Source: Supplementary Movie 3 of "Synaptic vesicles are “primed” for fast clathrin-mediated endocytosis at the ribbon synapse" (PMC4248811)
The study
The authors isolate retinal bipolar cells from adult transgenic zebrafish and use TIRF microscopy, which lights up only a thin layer next to the surface membrane, to follow synaptic vesicle fusion, membrane retrieval and clathrin when the synaptic terminal is depolarised.

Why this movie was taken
It is part of testing sypHy as a reporter. SypHy is a synaptophysin-based pHluorin that senses the pH inside vesicles: dim when the interior is acidic, brighter when it is not. One channel, one panel: the footprint of a living terminal expressing sypHy. Grey level is relative change in fluorescence, not raw brightness: black is ΔF/F = 0, saturated white is ΔF/F = 4. A white square at top left marks the depolarising stimulus (high-potassium solution puffed on; 0.5 s in the matching figure). Acquired at 20 Hz, every two frames averaged, so about 0.1 s per averaged frame; playback speed is not stated. No scale is given.

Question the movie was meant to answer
Does the sypHy signal at the terminal surface change around a brief depolarisation, and if so where and with what time course?

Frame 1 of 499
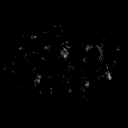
The terminal of a retinal bipolar cell is at rest here, pressed against the glass so that TIRF reports only its surface membrane and the vesicles just beneath. In these neurons, ribbons hold glutamate-filled synaptic vesicles close to voltage-gated calcium channels. Depolarisation opens the channels, calcium triggers fusion, and the terminal must then retrieve the added membrane to rebuild vesicles.

SypHy follows that cycle because its pHluorin faces the vesicle lumen. The proton pump keeps a resting vesicle acidic and the reporter quenched; fusion exposes it to the neutral outside medium and it brightens. It should dim again as the protein is retrieved and reacidified, or spreads away from the release site. The potassium puff will test whether, where and for how long this happens.

No stimulus marker is showing, and most of the footprint sits near zero change, as expected with little net fusion. Dark membrane is not empty of sypHy; it is simply at its baseline. The scattered, mostly faint patches above baseline may be occasional spontaneous fusion, or non-acidic organelles moving near the membrane, but noise is also possible where baseline fluorescence is low. One frame cannot separate these.

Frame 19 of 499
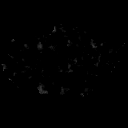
The terminal is still unstimulated, with no marker showing, yet its sypHy signal is not steady. Patches brightened across much of the footprint, were strongest about 0.6 to 0.9 s in and faded over the next 0.3 s. A second burst then lit nearly half the footprint within a single 0.1 s step and was mostly gone two steps later, leaving the membrane closer to baseline than at the start.

A spontaneous calcium spike is one possible cause, since some isolated bipolar cells fire them and release vesicles (PMC11580022). Retrieval and reacidification cannot easily explain the fades: across whole zebrafish bipolar terminals sypHy recovers with a time constant of about 4 s, and even its spread away from a single release site takes about 0.5 s (PMC6598641). The second burst, one frame long and shared by both halves, fits a brief movement of the terminal relative to the TIRF layer, or noise, better than fusion.

Most of the remaining faint patches do not hold their positions, but one near the lower-left margin stays in place after the burst, perhaps an organelle or surface sypHy held there. A response to the puff must clearly exceed this resting fluctuation.

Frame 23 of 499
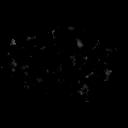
The terminal is still at rest, with no stimulus marker, and its sypHy signal shows no sustained rise. Most of the membrane stayed close to baseline for about 0.3 s, then faint patches appeared at many separated places within a single 0.1 s step. That rise is far smaller than the earlier fluctuations, so it is not evidence of a secretory response.

Fusion at many ribbons could brighten sypHy this quickly, but without the puff it would need a spontaneous calcium spike. A small movement of the terminal relative to the TIRF layer, or noise, explains such a scattered, simultaneous flicker at least as well.

Not every patch is fleeting: one at the terminal's upper margin stayed in nearly the same place throughout. It might be a non-acidic organelle or surface sypHy held there, but a dim margin also exaggerates ΔF/F, so position alone does not identify a release site.

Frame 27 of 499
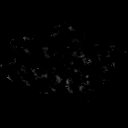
The terminal remains unstimulated, and its sypHy signal again flickers without a sustained rise. Patches brightened slightly, dimmed together across the footprint within about 0.1 s, then returned about 0.2 s later, many in new places. Retrieval and reacidification should be too slow for that shared dimming, so a small movement of the membrane relative to the TIRF layer, or noise, is more likely than a cycle of fusion and recovery.

One compact spot in the lower part of the terminal behaves differently: it holds its position and stays above baseline even while its surroundings dim. It could be a tethered, non-acidic organelle or a cluster of sypHy on the surface. Nothing shows that a vesicle fused there, because the spot was already present at the start of this interval. By contrast, a larger oval patch nearer the upper margin faded almost completely within 0.1 to 0.2 s, perhaps an organelle moving deeper, though noise is not excluded.

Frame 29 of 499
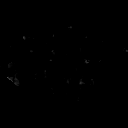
The terminal is still unstimulated, and its sypHy signal sinks back almost to baseline, modestly over the first 0.1 s and then sharply over the next. As before, such a shared drop is too quick for retrieval and reacidification to explain well. One patch beside the lower-left margin brightens slightly while most of the footprint dims. That would fit a small tilt or sideways shift of the terminal, although noise at a dim edge could do the same. Because negative changes also display as black, the membrane's true dip may be larger than it looks.

The compact lower spot that I suggested was a tethered organelle has now faded, so that reading is weakened. More persistent are a patch right of centre and others along the left margin, which stay in place while their surroundings fade. They could be fixed sypHy clusters or slow organelles, but no fusion event marks them as release sites.

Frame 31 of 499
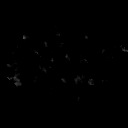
The terminal is still at rest, with no stimulus marker, and its sypHy signal has risen only slightly, within the range of its earlier fluctuations. After dimming a little further for about 0.1 s, many separate patches brighten or reappear together in the next 0.1 s. Such a scattered rise fits a small movement relative to the TIRF layer, or noise, better than coordinated vesicle fusion.

The patch right of centre that I called persistent almost vanishes before partly returning, so it is not a reliable fixed cluster. Patches at the upper-left and lower-left margins do stay in place, perhaps as surface sypHy or because dim edges exaggerate ΔF/F. In the lower right, a faint ring partly fills in at the same position; a non-acidic organelle moving closer to the membrane could do this, but so could the general brightening. None of these shows the localised flash and spread that would point to a fusion event.

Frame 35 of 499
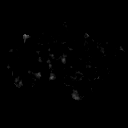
The terminal is still unstimulated, with no marker showing, and its sypHy signal goes through another brief swell. Patches brighten across most of the footprint for about 0.2 s, then largely fade over the next 0.2 s. As before, a rise and fall this quick and shared fits a small movement relative to the TIRF layer, or noise, better than fusion followed by retrieval.

A few patches do not follow the shared fade. One in the lower left-central terminal appears during the swell, then becomes brighter and more compact while its surroundings dim. Another near the lower margin peaks slightly late and outlasts the general fading. Non-acidic organelles drifting toward the membrane could do this; a single fusing vesicle would more likely flash, then spread and weaken.

The faint lower-right ring has disappeared, which weakens my suggestion of an approaching organelle. The upper-left margin patch persists, but its identity remains uncertain.

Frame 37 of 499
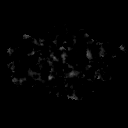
The terminal is still at rest, with no stimulus marker, and its sypHy signal dips for about 0.1 s, then rebounds across most of the footprint in the next 0.1 s. The rebound is fairly strong but remains a single unprompted step, so a small movement relative to the TIRF layer, or noise, is still more likely than coordinated fusion.

Two patches brighten most, an elongated one right of centre and a broad one just below centre, both from almost nothing. Fusion could raise sypHy this fast, but a single vesicle should begin as a compact spot and then spread. These are already broad when they appear, alongside many others, so whether they fade or spread next will matter.

The compact lower left-central patch stays visible through the dip, with little displacement. That makes brief noise less likely there and fits a tethered non-acidic organelle or a surface sypHy cluster better than one still drifting inward, as I suggested.

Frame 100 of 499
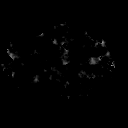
The terminal stays at rest through roughly 6 s, with no stimulus marker, and surface sypHy shows no net build-up. The signal swells and subsides repeatedly, most strongly about 0.7 s and 4.9 s in with weaker swells between, and ends with fewer patches than before. Any spontaneous fusion is therefore too sparse, or too well balanced by retrieval, to raise the average. The swells are shared by both halves of the footprint, so a changing distance between membrane and TIRF layer, or noise, could produce them too.

Most patches do not last from one second to the next. The two that rebounded strongly in my last note are gone within about a second, giving no sign of lasting release sites. The compact lower left-central patch lasts little longer, so I no longer favour a stably tethered organelle there.

One upper-left patch with a dark core comes and goes at the same place for over 4 s. It brightens with the shared swells and its core stays fixed and sharp-edged, so an uneven baseline explains that shape better than a lingering organelle. The left margin brightens repeatedly, as a shifting edge might.

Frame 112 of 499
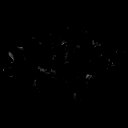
The terminal is still unstimulated, with no marker showing, and goes through one of its stronger resting swells without any lasting gain in surface sypHy. Patches brighten across most of the footprint over about 0.4 s, collapse within the next 0.2 s, and end sparser than they began. That shared collapse is again too quick for retrieval and reacidification to explain easily; a brief shift of membrane relative to the TIRF layer, or noise, remains more likely.

Within the swell, a compact spot in the lower right brightens sharply from a diffuse patch, then dims to a weak remnant within about 0.2 s. Spontaneous fusion followed by spread of sypHy could look like this, but the surrounding membrane rises and falls with it, and no clear outward spread is visible.

A lower-left patch brightens before the general swell, perhaps an organelle nearing the membrane, then fades with the rest. The left-margin patch persists throughout, so it may be held surface sypHy or a dim edge exaggerating ΔF/F.

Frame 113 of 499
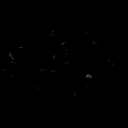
The terminal is still at rest, with no stimulus marker, and its sypHy signal keeps sinking toward baseline for another 0.1 s, as the tail of the swell described in my last note. The left-margin patch dims but keeps its place and outline, while the band of signal in the lower left-central terminal breaks into faint fragments without moving. Separate patches losing signal in place and together fits the membrane easing back in the TIRF layer, or noise, better than retrieval and reacidification at many independent sites.

The lower-right patch also holds its position but fades less than most, so it is now the strongest signal in the footprint. It could be a non-acidic organelle or surface sypHy held there. It neither flashes nor spreads outward in this step, so nothing here shows a vesicle fusing. With the footprint this close to baseline, the resting terminal has kept no lasting gain in surface sypHy.

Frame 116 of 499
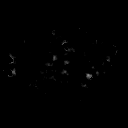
The terminal is still at rest, with no stimulus marker, and its sypHy signal starts another modest swell. For about 0.2 s most of the membrane stays near baseline, then many patches brighten together in the last 0.1 s, including several near the centre and one at the left margin. As before, a small movement relative to the TIRF layer, or noise, explains such a shared, unprompted rise better than coordinated fusion.

The lower-right patch behaves more independently. It holds its place, changes from an arch to a filled patch and brightens gradually, beginning before the general rise. A non-acidic organelle edging toward the membrane could do this, as could a local change in membrane contact. A single vesicle fusing would be expected to flash within one frame and then spread and weaken, which this patch does not do. If it is the spot that flared and dimmed in the earlier swell, its recovery weakens my suggestion of fusion there.

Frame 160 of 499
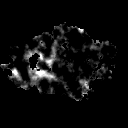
Depolarisation has now probably driven synaptic vesicle fusion: surface sypHy rises far beyond its resting flicker on one side of the footprint and stays high. A resting swell is under way when the stimulus marker appears, and it sinks almost to baseline 0.7 s later. One step after that, with the marker still on, a compact signal starts in the left half. It exceeds anything seen there at rest by 1.1 s after marker onset and reaches about six times its resting average as the marker goes off. Calcium entering near ribbons there would trigger fusion, exposing the pHluorin to neutral medium. The marker spans 13 frames, about 1.3 s at 0.1 s each rather than 0.5 s, so the true delays may be shorter.

The rise outlasts the marker by at least 2 s and extends inward as bright bands, while the lower-right margin joins later. Continued fusion, or sypHy diffusing from release sites, could spread it; either way, retrieval and reacidification have not yet cleared it.

Movement probably contributes. The centre first falls below its resting average as the left side brightens, as a tilt could cause, although acid released from vesicles might also dim surface sypHy briefly. The brightest signal surrounds a sharp-edged dark core, which is probably a ΔF/F artefact. A dim baseline beside it would exaggerate the change, so brightness there does not prove a release hotspot.

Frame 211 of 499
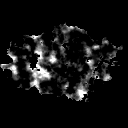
The terminal holds a raised sypHy signal throughout these 5 s, instead of simply recovering: averaged over a second, it stays four to five times its resting level. On top of that plateau the signal swings strongly, with peaks roughly every second and deep, brief troughs, the last of which is followed by a steep climb over 0.7 s to the strongest signal so far. No stimulus marker is in view.

A lasting plateau fits fusion running ahead of retrieval, or exposed sypHy still waiting on the surface; in zebrafish bipolar terminals, sypHy clearance after depolarisation takes several seconds (PMC6598641). Late release driven by lingering calcium or spontaneous spikes could add to it. The swings themselves are shared by both halves of the footprint and are too fast for retrieval, so movement in the TIRF layer probably produces most of them, perhaps because added membrane lowers tension and lets the terminal swell or shift its contact.

The response also spreads. The lower-right margin brightens progressively, and patches appear along the upper margin and right side, while the left half stays strongest overall. The dark core keeps the same jagged lower edge while its surroundings change, supporting a fixed ΔF/F artefact.

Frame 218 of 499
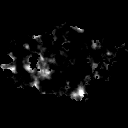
The terminal's sypHy signal falls from its peak by more than half within 0.7 s, too quickly for retrieval and reacidification to explain easily. It halves in the first 0.3 s, most of all in the centre and right side, then recovers to about three quarters of the peak over the next 0.2 s before fading again. Reacidifying vesicles should not recover together like that, so the membrane probably moved relative to the TIRF layer. This makes late release a weaker explanation of the steep climb to that peak, which I had left open.

The loss is uneven. Signal stays strong at the left margin, below the dark core and most of all at the lower-right margin, which could be sypHy still on the surface awaiting retrieval, or altered contact there. Around the core, the right flank dims while signal on the lower left strengthens for a few frames. A sideways shift, or sypHy spreading within the membrane, could do this. The core's lower outline stays put, still consistent with a ΔF/F artefact.

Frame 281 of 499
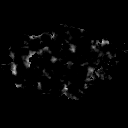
The terminal loses most of its broad sypHy response over about 6 s, ending with scattered patches. A net decline over seconds suits retrieval and reacidification of vesicle membrane, but its course is uneven. After an early drop the signal rebounds about 2.4 to 3.2 s in, briefly above its starting level, and again about 5 s in, before fading. Without a new stimulus, these shared, brief rebounds probably reflect membrane moving in the TIRF layer, though some late fusion is possible.

The pattern changes in a way that movement alone explains less easily. The left half, which led the response, still dominates at first, but by the second rebound it is no brighter than the right, much as in the resting swells. The localised part of the response has therefore largely cleared, by retrieval or by sypHy spreading through the membrane.

The lower-right margin fades almost completely by about 2 s but flares again in both rebounds, so altered contact looks likelier there than sypHy awaiting retrieval. Signal below the core fades more gradually and is nearly gone. A compact patch to the core's right stays nearly in place from about 1 s onward, perhaps a surface cluster or lingering endosome. The core's jagged left edge also persists, still consistent with a ΔF/F artefact.

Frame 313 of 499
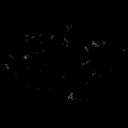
The terminal now returns close to its resting sypHy level, as expected if most membrane added after the puff has been retrieved and reacidified, or its sypHy has spread away. The final 3 s are not a smooth recovery, however. The signal dips within 0.5 s, swells across the footprint by about 1.1 s, stays raised for roughly another second, then fades to sparse, dim patches. No stimulus marker accompanies the swell, so movement in the TIRF layer or noise explains it better than a new round of coordinated release, and the final low could partly be a trough of the same fluctuation.

The compact patch to the dark core's right stays near its place through much of the swell but is gone at the end, so any surface cluster or endosome there was not permanent. Right of centre, a patch briefly becomes a ring with a sharp dark centre, then fills in and fades. That could be an organelle, but a ΔF/F artefact is likelier than a fusion site, since no clear outward spread follows.

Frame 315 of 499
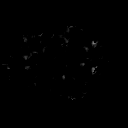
The terminal stays near its resting sypHy level for another 0.2 s, with no stimulus marker and no net gain to suggest renewed release. This is too short to tell lasting recovery from a trough of the fluctuation.

The patches no longer change together. A patch in the right half strengthens over both 0.1 s steps and shifts slightly toward the upper margin, while the lower-margin patch fades to fragments. A uniform approach to the TIRF layer would not produce opposite changes, so a slight tilt, separately moving organelles or noise fits better. The right-hand patch has a ragged dark interior, so it could equally be a ΔF/F artefact.

A compact spot just below centre also brightens stepwise without moving or visibly spreading. A non-acidic organelle, perhaps an endosome, edging toward the membrane could do that; a fusing vesicle would more likely flash abruptly, then spread and weaken.

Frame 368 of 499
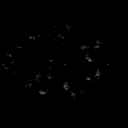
The terminal swells and fades several times without keeping any added surface sypHy. Signal climbs across the footprint to a first peak 0.5 s in, drops by more than half over the next 0.3 s, and peaks again about 1.1 and 1.7 s in. It sinks by 3.5 s, partly returns between 4.4 and 4.8 s, and is near baseline at the end. The tallest peaks only match the strongest swell seen before the puff. With no new stimulus and repeated falls across the whole footprint, movement in the TIRF layer, or noise, explains this better than rounds of release and retrieval. Some late spontaneous fusion is not excluded. Returning to the same low level makes lasting recovery from the puff more convincing.

A patch near the upper-right margin keeps its place for over 2 s before fading, perhaps surface sypHy or a lingering organelle. Left of centre, an elongated patch tightens into a bright spot around 4.4 s, then almost vanishes; fusion is possible, but no spread is resolved. The compact spot below centre disappears within 0.9 s, weakening my endosome suggestion. Small sharp-edged holes recur in fixed places within brightening patches, supporting ΔF/F artefacts rather than ring-shaped organelles.

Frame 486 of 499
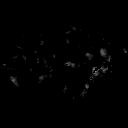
The terminal ends this 12 s stretch with surface sypHy close to its resting level, more than 30 s after the puff, and no stimulus marker has shown. On the way it swells and fades repeatedly, most strongly about 1.3 s in and again about 4 to 5 s in. No swell exceeds the range seen before the puff, and the average over the whole stretch matches the average then. That strengthens the case for lasting recovery: most of the protein exposed by fusion has probably been retrieved and reacidified, or has spread away, though the signal cannot separate these. The swells are too brief to be rounds of release and retrieval, so movement in the TIRF layer, or noise, remains the likelier cause.

The remaining patches have been redistributed rather than restored to one pattern. The ringed patch near the lower margin has faded to a weak remnant, while an oval patch near the right margin, a ragged chain along the lower-right margin and a patch at the lower left are present. Slightly altered membrane contact, moving organelles or noise could do this. The lower-right margin brightened strongly after the puff, but this faint return is within resting flicker, so it is probably not residual sypHy awaiting retrieval.

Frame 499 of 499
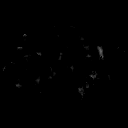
The terminal goes through one more unprompted swell and again keeps no added surface sypHy, ending the movie near baseline. Patches brighten across the footprint to a peak about 0.7 to 0.9 s in, then fade, most steeply in the last 0.2 s. Such a shared collapse is too quick for retrieval and reacidification to explain easily, so movement in the TIRF layer, or noise, remains likelier.

The oval patch near the right margin is more independent: it narrows, keeps brightening to near saturation while its surroundings fade, then drops to a weak remnant within 0.2 s. A non-acidic organelle nearing and leaving the membrane, or local contact, could do this. Fusion is less likely, since the rise takes several frames and no spread follows.

Local brightness alone therefore cannot identify release here. The puff response stands out by being broad and lasting seconds, but movement may still have contributed to its size and shape.

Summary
A bipolar cell terminal releases glutamate when calcium enters near its ribbons and vesicles fuse. Fusion exposes sypHy to neutral medium and brightens it; retrieval with reacidification, or spread from the release site, dims it.

For about 12 s the resting terminal showed only brief, shared swells (frames 1 to 124) and built up no surface sypHy. The stimulus marker is on from about 12.4 to 13.6 s (frames 125 to 137). SypHy began to rise on one side 0.8 s after marker onset, while the marker was still on, then extended inward and later reached the lower-right margin. From about 16 to 22 s it held a strongly fluctuating plateau averaging four to five times the resting level. It then declined unevenly and was low by 28 s (frame 281). Swells as large as the strongest resting ones continued until about 34 s. After about 37 s the signal stayed within its resting range.

The course fits fusion followed by clearance, but membrane movement in the TIRF layer probably shaped it. All times assume 0.1 s a frame. The marker then lasts 1.3 s rather than the 0.5 s of the matching figure, so the true times may be shorter.

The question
Partly answered. SypHy does change around depolarisation: on the responding side it exceeds its whole resting range about 1.1 s after marker onset and stays raised for seconds (frames 136 to 220, against frames 1 to 124). It starts on one side, around a fixed dark core, while the centre briefly falls below its resting average; the lower-right margin joins about 2 s after marker onset. The one-sided excess has largely gone by about 27 s (frame 269), and the average after 37 s equals the average before the puff (frames 369 to 499).

The movie does not cleanly give the time course of retrieval. Fast swings shared by both halves ride on the response, and sypHy alone cannot separate retrieval and reacidification from lateral spread. Individual release sites are not identified.

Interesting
1. SypHy holds its plateau, and even peaks, several seconds after a brief puff (frame 211). In the companion movie of another sypHy terminal, the signal jumps within about two frames of the marker and then declines. Prolonged release driven by lingering calcium is possible here, but swelling or altered contact may also sustain it, since exocytosis lowers membrane tension in these terminals (PMC11580022). Confidence in the plateau is high, in its cause low. Test: image calcium and a membrane or cytosolic marker alongside sypHy, and repeat without external calcium.

2. The response starts on one side, around a sharp-edged core that hardly ever brightens in the whole movie. Ribbons or calcium channels may be clustered there, or the puff may be uneven. A dim baseline beside the core would also exaggerate ΔF/F. Confidence in the asymmetry is fairly high, in a release hotspot low. Test: show the raw baseline image, label ribbons, image calcium, and puff from the opposite side.

3. The footprint repeatedly brightens and dims together, before, during and after the response, sometimes within a single 0.1 s step (frame 14). This is too fast for retrieval, for which sypHy across zebrafish bipolar terminals takes about 4 s (PMC6598641). It is probably movement or noise, though spontaneous calcium spikes could contribute to the rises. Confidence in movement or noise is moderate. Test: image a pH-insensitive membrane marker and calcium at rest, and block calcium channels. Swells that persist would argue against release.

